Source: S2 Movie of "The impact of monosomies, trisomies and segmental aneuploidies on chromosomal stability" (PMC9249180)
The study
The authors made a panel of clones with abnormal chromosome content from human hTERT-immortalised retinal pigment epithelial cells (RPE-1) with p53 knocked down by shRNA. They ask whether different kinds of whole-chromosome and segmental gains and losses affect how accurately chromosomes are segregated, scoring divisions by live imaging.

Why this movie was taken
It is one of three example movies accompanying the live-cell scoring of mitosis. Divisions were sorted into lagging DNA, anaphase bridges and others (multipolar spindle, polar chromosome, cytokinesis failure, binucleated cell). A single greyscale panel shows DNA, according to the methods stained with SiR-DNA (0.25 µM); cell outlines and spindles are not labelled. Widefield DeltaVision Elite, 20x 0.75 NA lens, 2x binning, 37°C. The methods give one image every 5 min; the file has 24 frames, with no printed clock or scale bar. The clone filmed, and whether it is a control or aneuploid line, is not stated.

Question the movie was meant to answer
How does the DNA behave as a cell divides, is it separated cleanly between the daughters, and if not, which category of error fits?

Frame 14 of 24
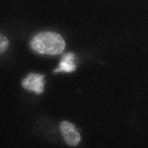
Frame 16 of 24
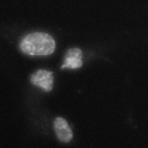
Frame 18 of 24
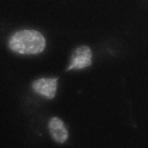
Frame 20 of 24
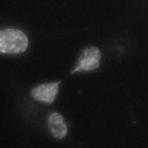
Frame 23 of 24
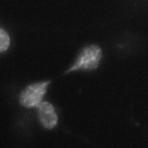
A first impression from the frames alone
Both early-G1 nuclei stretch along one shared line across a gap with almost no resolved DNA. Seen: the two nuclei taper toward each other along one line. The gap between their tips widens from frame 18 on, neither tip recoils, and at most a trace of SiR-DNA lies between them. Inference: a chromatin thread too thin for this imaging still joins the nuclei and carries tension, so nuclear shape reports a bridge that the DNA signal nearly misses. Known: chromatin bridges in RPE-1 cells can persist for hours and deform nuclei. Alternative: cytoskeleton running to a shared midbody pulls on both nuclei with no continuous DNA. A bridge this thin could be missed by scoring based on visible strands.

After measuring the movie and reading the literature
A thin DNA bridge stretches both daughter nuclei
After one cell division the two new nuclei are drawn into points facing each other, most likely because a thin, faintly visible DNA thread still joins them; this is ordinary behaviour for the chromatin bridge that the movie was published to illustrate.

When chromosome material stays shared between two daughters, their nuclei remain tied after mitosis. The question was whether the pointed nuclei ending this movie reveal such a tie where the dye shows almost nothing. The decisive tests, cutting the thread or labelling membrane and midbody, cannot be run here, and this is one cell: 1 of 1 bridge divisions, with no second bridge in the other two movies.

The shape change is real. From frame 18 both daughters taper toward each other, within 1-5 degrees of the tip-to-tip line through frame 21 and up to 15 degrees later. By frame 24 the tips reach 1.5 and 1.9 equal-area radii; non-dividing neighbours reach 1.16-1.28 without polarity. The gap widens at three thresholds and neither tip retracts. The right nucleus is pointed from frame 13, the left only from about frame 18, so the first reader's start is right for one nucleus.

The gap is probably not empty. In 6 of 6 frames from 18 to 23 a ridge of 2.3-3.3 grey levels lies on the tip line after halo subtraction, above the 95th percentile of both background and halo-zone lines. In 12 of 12 non-sister pair-frames the ridge is at most 0.80. Against this, it exceeds the largest halo-zone value in only 2 of 6 frames, fit error is as large as the ridge, and S1 daughters give ridges in short gaps, 2.90 in frame 13. I therefore discard frames 13-17. Frame 24 sits at noise level; a thread as strong as in frame 23 would have shown, so it has thinned or broken.

A strand is plain at anaphase in frames 10-11. The source paper titles the file 'Example of chromatin bridge' and plots bridge frequencies, not later nuclear shape. The bridge was thus not missed by scoring.

I put a persistent bridge shaping both nuclei at about 85% for this cell. Seen: taper, widening, faint ridge, anaphase strand. Untested: continuity, tension, whether the thread causes the taper, and why the bridge formed; SiR-DNA with imaging light can itself cause bridges in RPE-1, though bulkier ones.

The nearest paper I opened, PMC12528419, already reports nuclei elongated along bridges under LINC-actin tension. PMC7347108 reports bridges lasting into interphase and histone reporters failing on stretching. What remains is a timed example in one cell, of low interest.

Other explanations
1. Bridge already broken in f18-24, stumps keeping their shape: about 7%. For: f24 ridge at noise level. Against: ridge in f18-23 and tips still lengthening. Within the bridge reading, a break between f23 and f24 is perhaps 15%.
2. Cytoskeleton or shared midbody pulls both nuclei without DNA: about 6%. For: same geometry expected; nothing labelled to exclude it. Against: DNA-dye ridge in the gap and an anaphase strand. It could act together with DNA.
3. Halo or compression artefact: about 2% for the taper and gap together; for the faint ridge alone higher, about 10%, given S1 f13 and the halo-zone maxima.
Cause of the bridge is untested: dicentric or catenated chromosomes, or SiR-DNA with imaging light. PMC10509460 reports severe bridges in RPE-1 at 20-500 nM; 250 nM was used here. Those involve bulk chromatin, unlike this thin strand.

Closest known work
Nearest: PMC12528419 (opened at passages). Daughter nuclei with intact bridges are elongated parallel to the bridge; this depends on LINC-actin links and an intact lamina. Same: bridge-aligned nuclear deformation read as tension. Differs: lamin, envelope and actin markers and perturbations; axis ratio rather than pointed taper. Left as new: only a timed example of taper and thread fading in one RPE-1 cell.

PMC7347108 (opened at passages): bridges persist into interphase and lengthen as cells migrate; GFP-BAF keeps its signal on stretching, unlike histone reporters. Differs: induced bridges, breakage followed; SiR-DNA not what was compared in the passages read.
PMC4718638 (opened at passages): many bridges persist into early G1 in fixed cells of other lines.
PMC8505897 (opened at passages): visible gaps in mitotic bridges often are real breaks; supports rival 1.
PMC10509460 (opened at passages): SiR-DNA with light induces severe bridges; a possible cause.

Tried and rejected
First segmentation failed on a marker, redone. Raw ridge contrast was not trusted because two bright wedges add halos; a fitted halo was subtracted. Empty-background lines proved too lenient a null, so halo-zone lines, non-sister pairs and S1 daughters were added; this removed f13-17 from the evidence and weakened f18. Path-minimum intensity falls 20.5 to 15.2 over f18-24 but has no matched null, so it is not used. Dye sums were not read as DNA content (display scaling unknown). No conversion to microns (no scale bar).

